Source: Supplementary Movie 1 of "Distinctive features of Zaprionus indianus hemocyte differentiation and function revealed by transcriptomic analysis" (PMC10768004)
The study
The authors examine the types, differentiation and function of hemocytes in larvae of Z. indianus, with and without infection by parasitoid wasps, using antibody staining, functional tests, live imaging and RNA sequencing. Hemocytes described in this species include spherical plasmatocytes of different sizes, giant hemocytes with one or more nuclei, and cell fragments without a nucleus.

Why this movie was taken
To follow live hemocytes outside the animal. Wild-type larvae were infected with the wasp Leptopilina victoriae and dissected in Schneider's medium with serum and phenylthiourea, at room temperature. The caption says 48 h after infection, the methods say 72 h. Single panel, transmitted light on an inverted microscope with a colour camera; no fluorescent marker or stain is mentioned, so colours carry no label. Stated duration 75 min, one photograph every 13 s; the file has only about 161 frames, so the true interval per frame is uncertain. No clock or scale bar; black side borders.

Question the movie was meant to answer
How do individual live hemocytes from wasp-infected larvae behave over time, in shape and movement?

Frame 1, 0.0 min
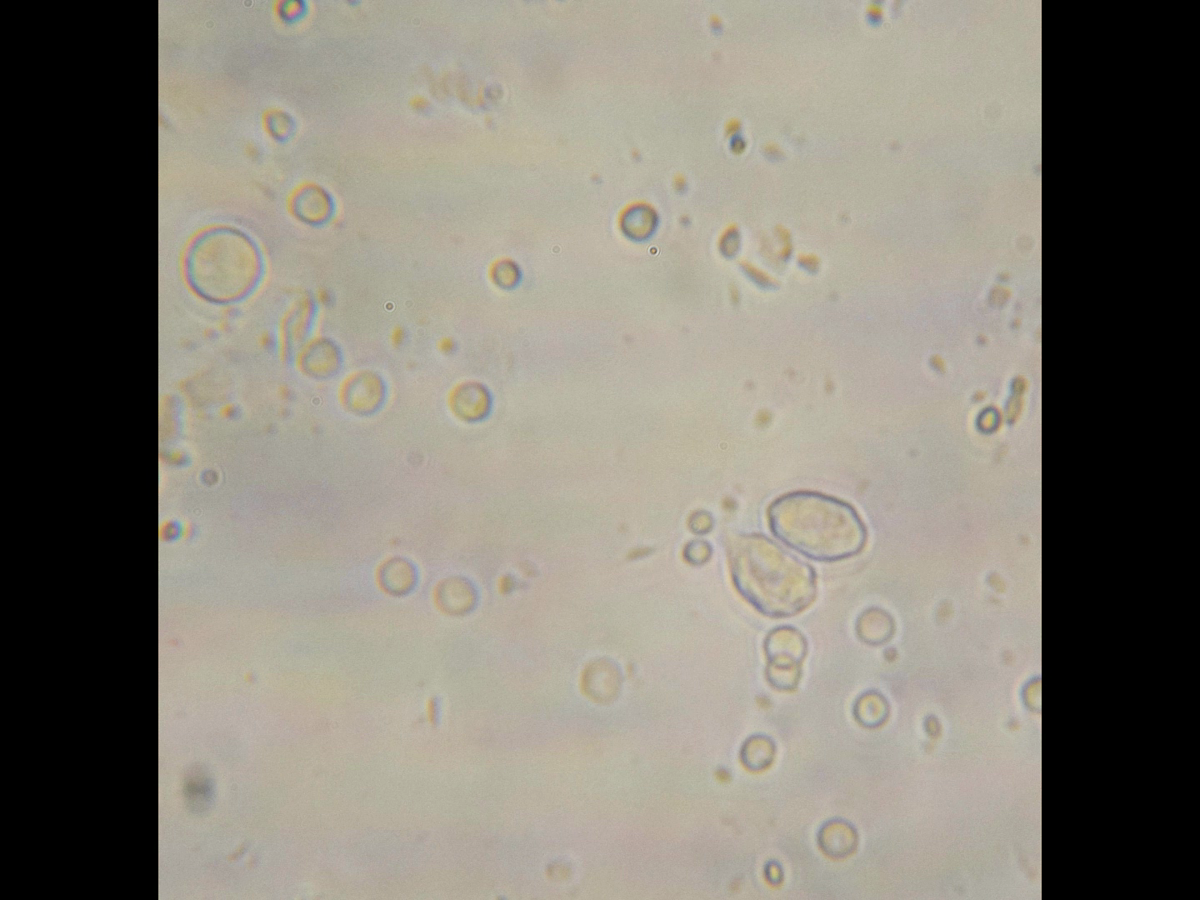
These are live hemocytes, the fruit fly's circulating immune cells, released from a wasp-infected larva into culture medium. In drosophilids, plasmatocytes normally engulf microbes and debris, and hemocytes attach to foreign bodies too large to engulf, such as a wasp egg, and build a capsule around them. *Z. indianus* also makes giant hemocytes with one or more nuclei, along with anucleate fragments. The movie tests what individual cells do after infection: whether they spread, crawl, touch, fuse or shed pieces.

At the start most cells are unspread. Round, smooth-edged cells of varied size, probably plasmatocytes, lie scattered and mostly separate. Three cells are far larger and are good candidates for giant hemocytes, although no nuclei can be counted without a stain: two ovoid cells lying side by side, each covering about five to six times the area of a typical round cell, and one lone smooth sphere of nearly the same area. One ovoid cell has a tapered end and an uneven, granular interior, and a faint rim around the pair may be thin lamella spreading on the substrate, or partly an optical halo. Their contact could be adhesion, early fusion or the end of a division; one frame cannot decide. The small bodies between cells may include anucleate fragments, but also debris or out-of-focus cells.

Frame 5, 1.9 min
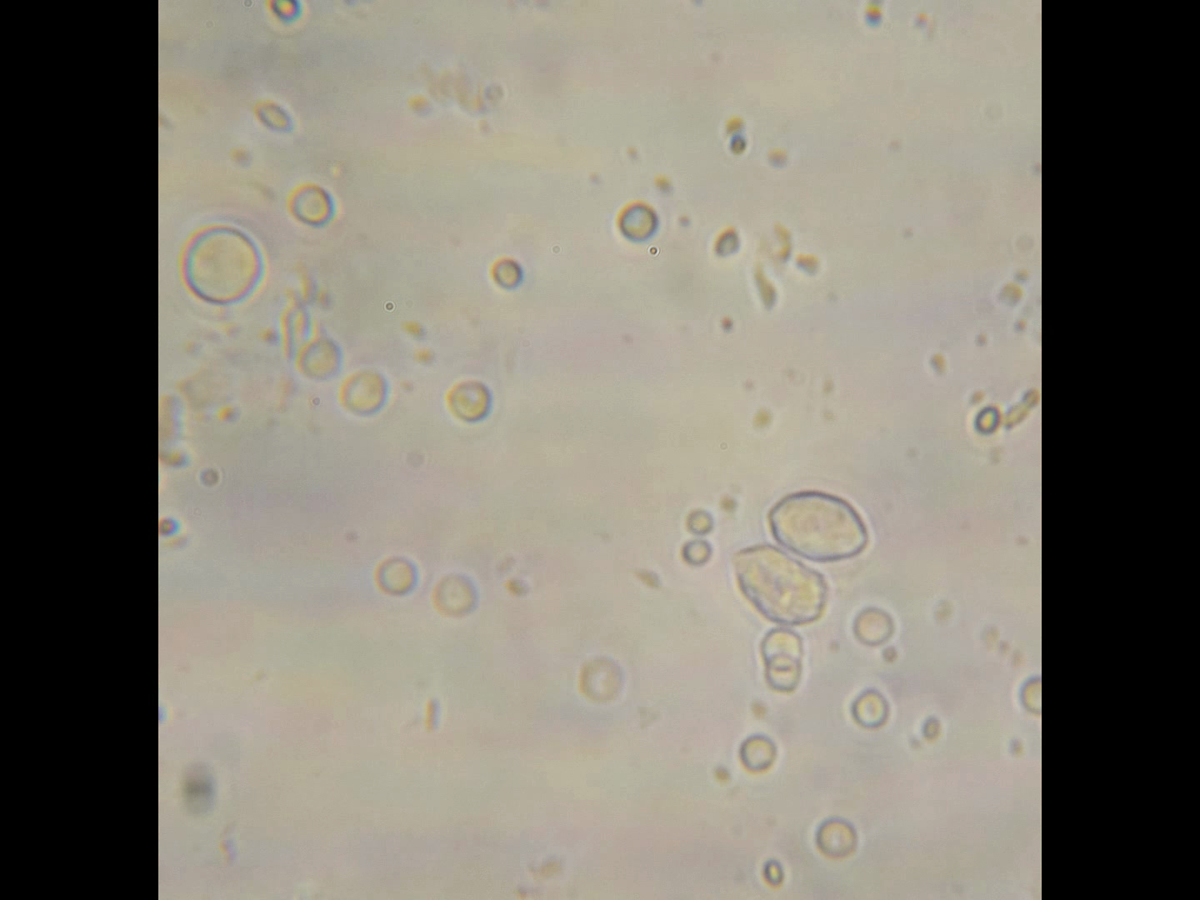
The more granular giant hemocyte is actively moving. Its tapered end draws in while its opposite, broader end advances toward the two small overlapping cells, closing the narrow gap to the nearer one. The other giant and most round cells hardly shift, so this is not stage drift or general flow. A trailing tip pulled in by actomyosin contraction, with actin-driven extension at the front, would explain it, although neither protein is visible here.

The moving cell slides along its giant neighbour, and a clear boundary remains between them. That fits loose contact better than fusion, and nothing suggests a division finishing. The two small cells now form a more elongated, capsule-like outline, perhaps because they overlap more or are being pressed; whether they have joined is unclear.

Spindle-shaped bodies elsewhere swing and tilt in place, probably tumbling passively. The round, presumed plasmatocytes remain unspread, so motility clearly differs between cells, even between the two giants.

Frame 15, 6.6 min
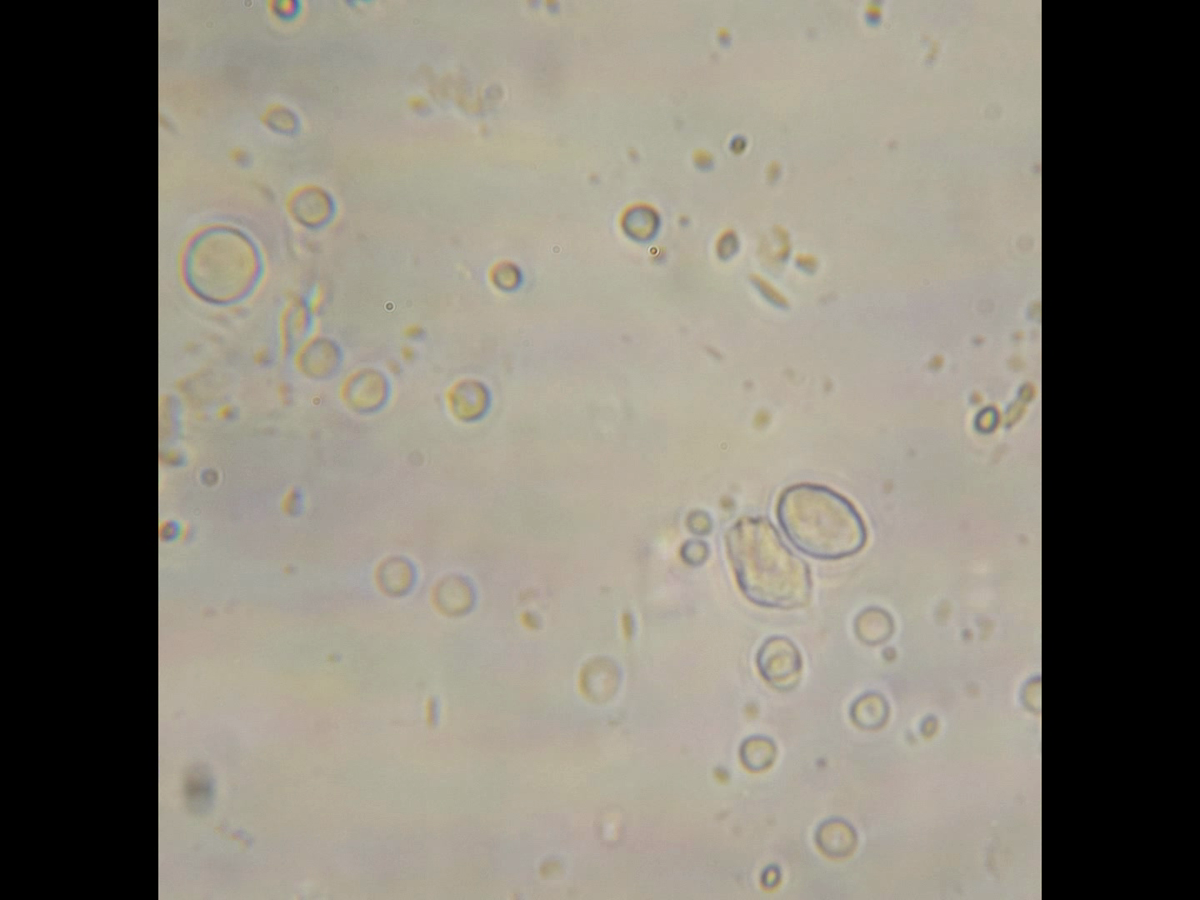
The granular giant hemocyte reverses direction, so its polarity is not fixed. It first keeps pressing toward the two small overlapping cells, then from about 4 min backs away, opening a clear gap and leading with the end that had been its trailing tip. That end turns blunt, notched and ragged, while the retreating end squares off. Probably actin protrusion has shifted to the former rear and contraction to the former front; contact with the small cells may have prompted the switch, but it could be spontaneous.

The smoother giant is not inert either: it shortens, broadens and tilts slightly, perhaps pushed by its neighbour. The two lie along a longer shared face, yet both outlines persist, so adhesion still fits better than fusion.

The small pair has telescoped into one nearly round outline enclosing another. This persists after the giant withdraws, so continued pressure is not holding it. Stacking, engulfment or early fusion all remain possible. The round cells stay unspread.

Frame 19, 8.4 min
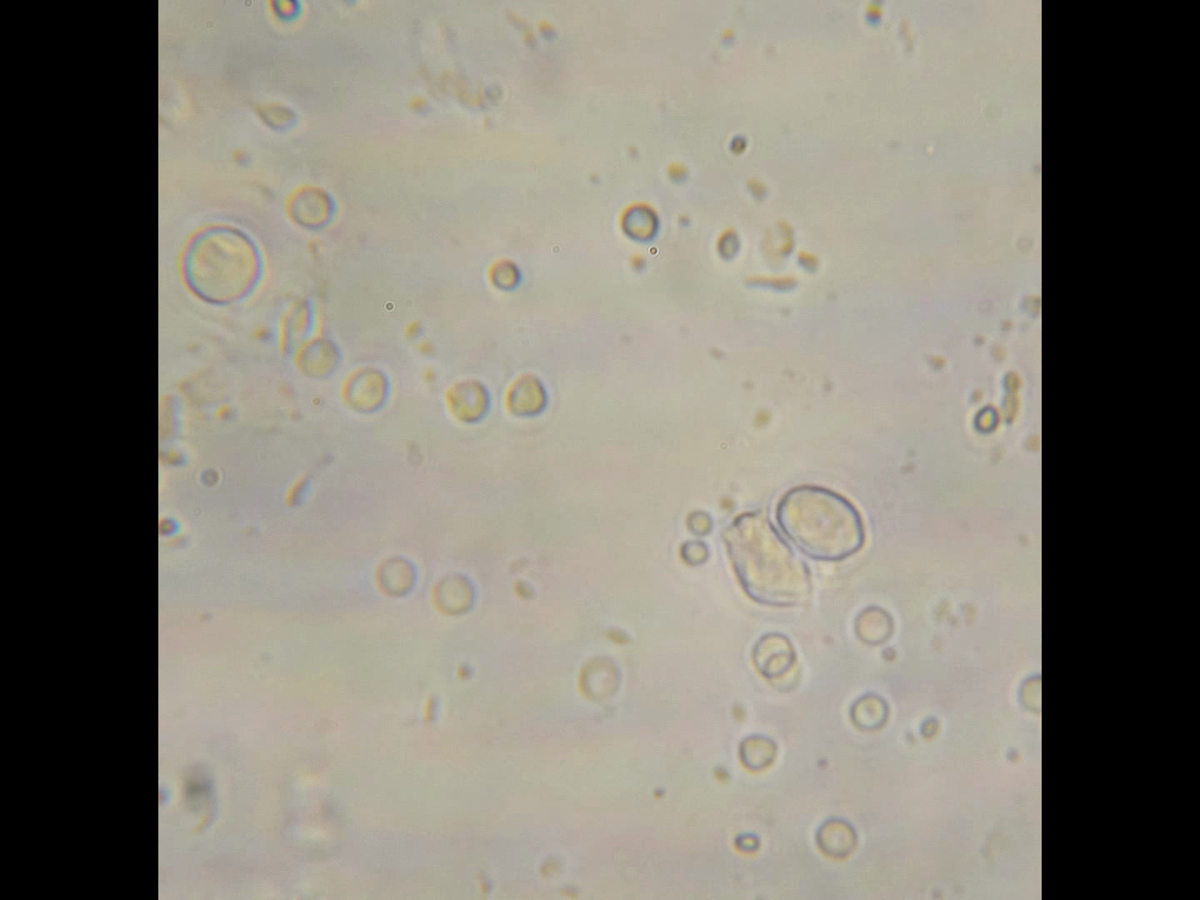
The granular giant hemocyte stops making clear headway and instead remodels its edges. Its leading end narrows and becomes angular, with a dark, uneven margin that changes shape as it goes. The opposite end stays broad and slants to a thin, pale corner. This could be ruffling at one end while the other stays anchored as a flatter sheet, with protrusion and contraction roughly balanced, but adhesion sites cannot be seen. The smoother giant barely moves and their boundary persists, so fusion gains no support.

The two small overlapping cells slip partly apart: one shifts slightly toward the giants, exposing a crescent of the other. Both outlines stay traceable through the overlap, so stacking now looks more likely than engulfment or fusion.

A new hemocyte settles out of suspension beside a round cell, sharply defocused at 7.0 min and in focus by 7.5. It then becomes more angular without touching its neighbour, possibly early attachment, although turning could look similar.

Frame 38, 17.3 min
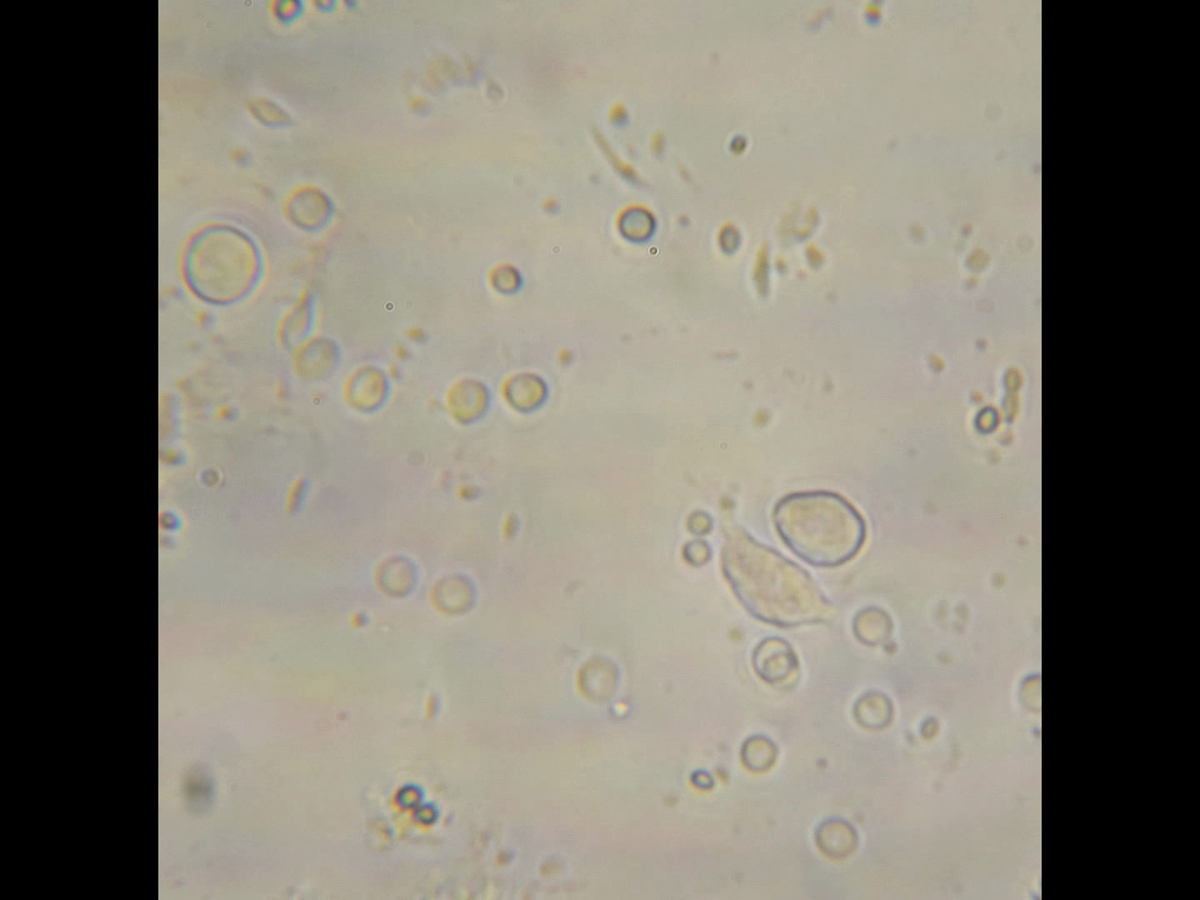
The granular giant hemocyte turns from a blocky cell into a stretched, bipolar one. It first draws one end to a point, then by 13-14.5 min bows into a crescent with its hollow side toward the smoother giant, and by 17.3 min it is a spindle with two pale, tapering tips. Those tips are probably thin protrusions adhering to the substrate while the body is pulled taut between them. With two competing ends, it changes shape more than it travels; one tip reaches the two small separate cells beside it without visibly moving them.

A gap opens along most of the giants' former shared face, with no visible bridge, then narrows again. This argues strongly against fusion so far. The smoother giant swings upright and back, ending broader and more angular, perhaps partly by passive rocking.

The stacked small cells slide almost concentric and apart again, which further favours overlap over engulfment. The newly settled hemocyte is round again, so its earlier angularity was probably turning rather than attachment.

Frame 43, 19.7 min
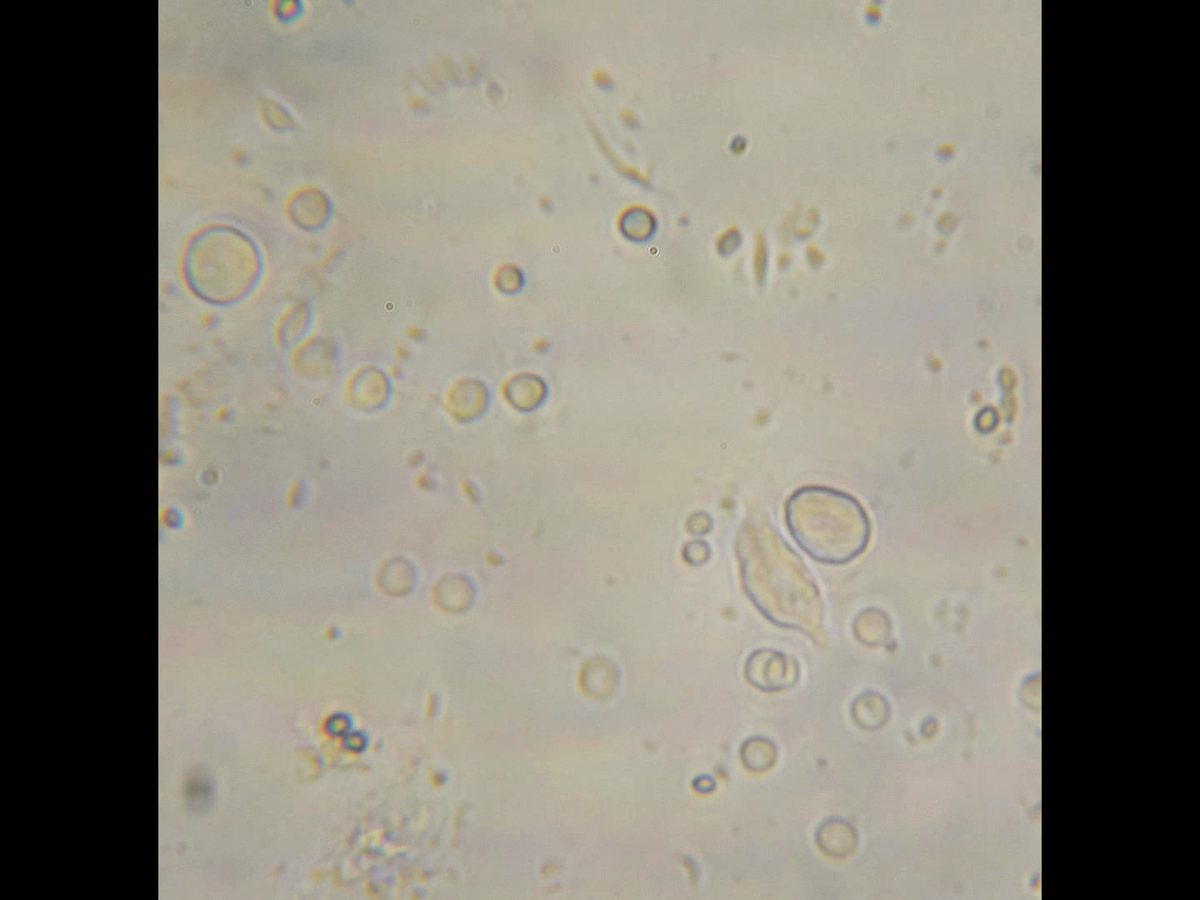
The granular giant hemocyte now reorients, swinging steeper while staying a two-ended spindle. Its lower tip lengthens from about 18.3 min and drops toward the space between the stacked small cells and the adjacent round cell, and its upper tip withdraws from the two separate small cells, which stay put. That suggests no firm bond with them. The tips probably release and re-form attachments at different moments, so the cell pivots more than it travels. The smoother giant shifts slightly away and becomes more compact, still with its own outline, so close contact without fusion holds.

The stacked cells slide apart into a side-by-side overlap, with both edges visible through the shared zone, strengthening the case for stacking.

A small doublet trailing granular material glides steadily past the unspread round cells, keeping its arrangement. This looks like passive carriage of a joined cluster by slow flow. The round cells barely move, so they may be lightly attached despite not spreading, or lie in stiller fluid near the substrate.

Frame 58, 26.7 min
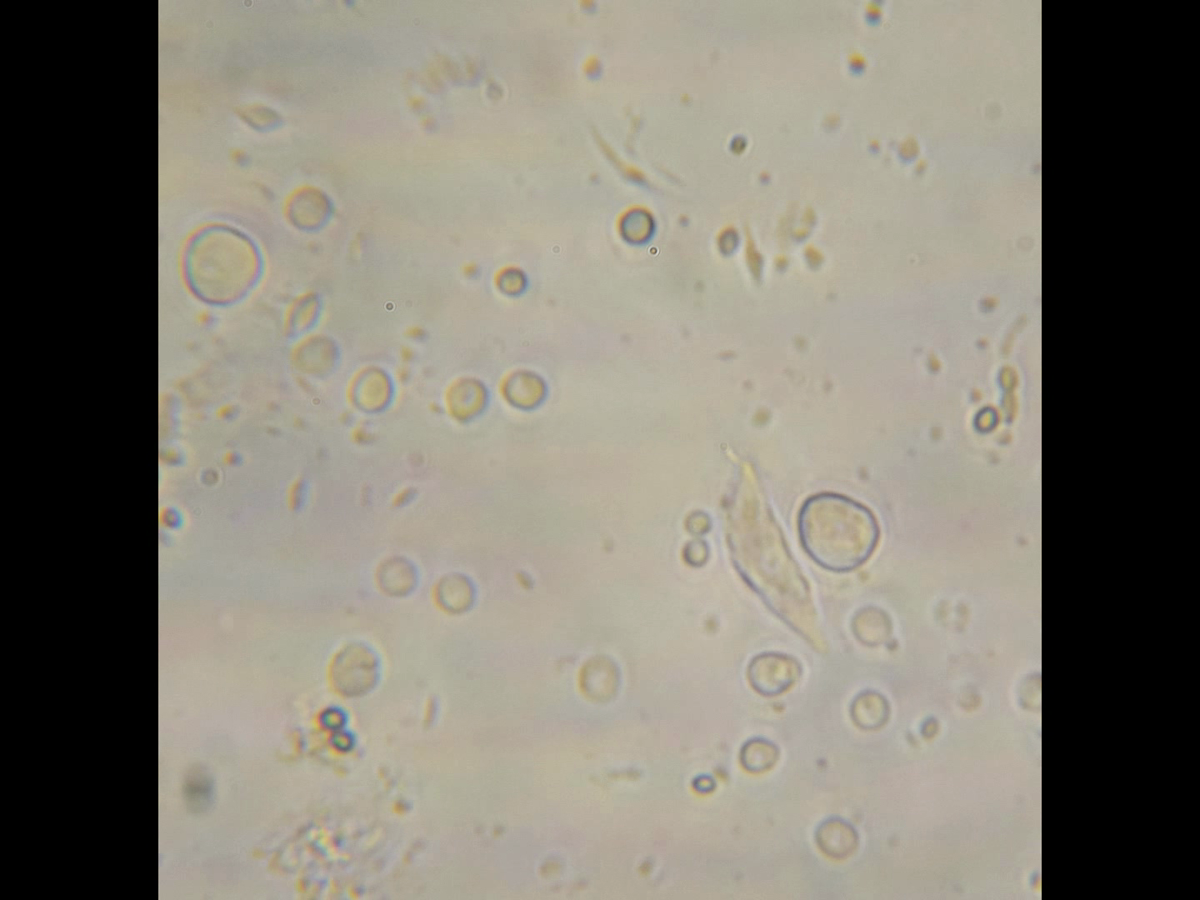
The granular giant hemocyte first shortens, then stretches into a longer, thinner spindle than in the previous frame. It is compact at 22-23.4 min, then from 24.4 min its upper end grows into a fine, bent process extending past the two small separate cells, while the lower tip stays near the stacked pair. Probably renewed actin protrusion, with the lower end holding as an anchor, draws the body taut. The cell still travels little. The smoother giant develops an irregular outline, then rounds up across a clearer gap with no visible bridge, again arguing against fusion.

Another hemocyte arrives by 22 min beside a small dark-edged doublet. It is initially wedge-shaped and sharply outlined, but by 24.4 min has become a broader, paler disc with a visible granular interior. This could be rapid flattening onto the substrate, or a flat cell tipping over. By 26.7 min it has moved off the doublet, so any contact was brief, with no sign of engulfment.

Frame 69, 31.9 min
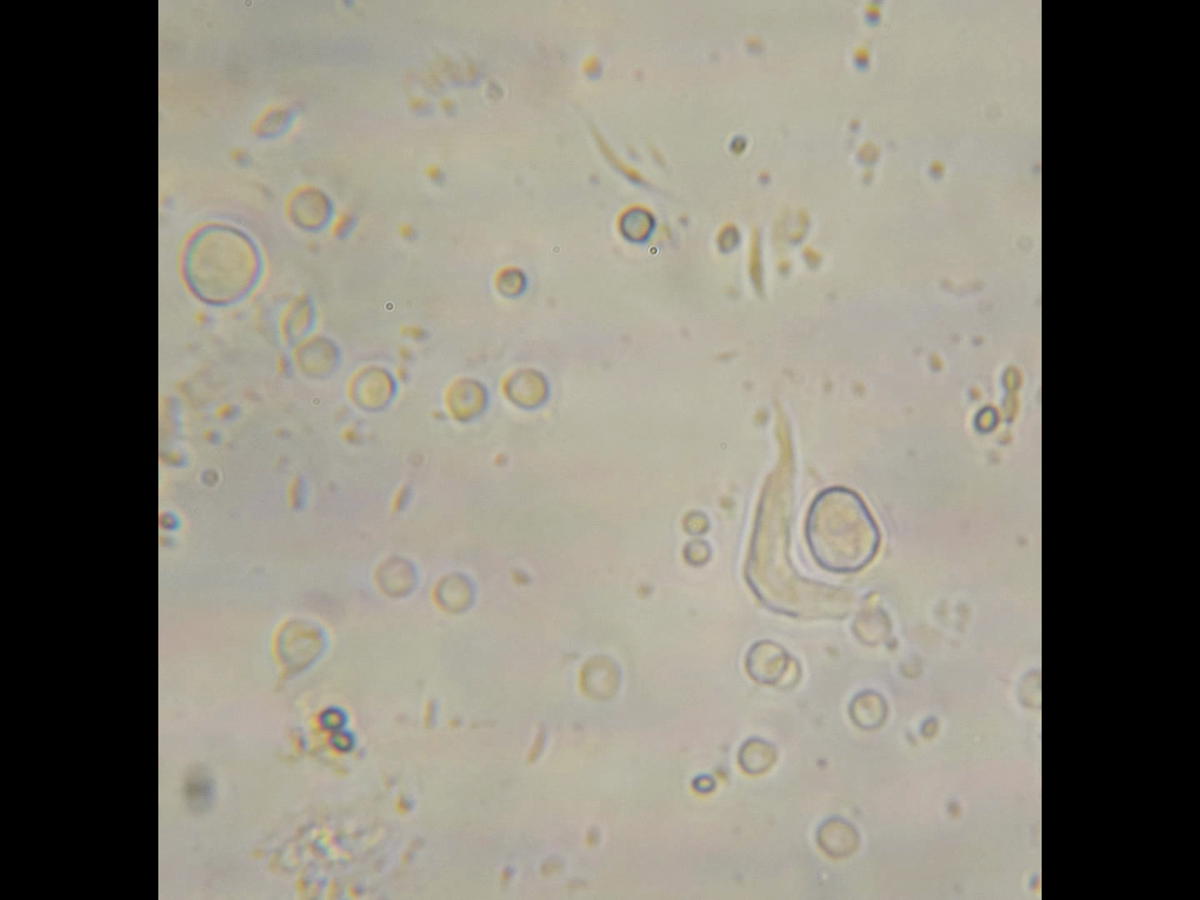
The granular giant hemocyte now curls around its smoother neighbour. Its lower tip reaches the round cell below that neighbour by 27.7 min, then thickens into a broad arm that, from about 30 min, swings up beneath the smoother giant. The straight spindle thus becomes a crescent and then a hook, while the opposite tip lengthens again into a fine process. Probably both ends protrude and grip as the middle bends under contraction; the body also pulls away from the two small separate cells. The hook could be contact-guided wrapping, or two ends pulling along different directions. A thin gap still follows the inner curve and the smoother giant stays compact, so neither engulfment nor fusion is shown. The contacted round cell is not displaced.

The recent arrival glides steadily away from the dark doublet and takes a teardrop shape with a tapered tail. This suggests polarized crawling, though slow drift with a trailing tether is possible. The stacked pair again slides almost concentric and apart.

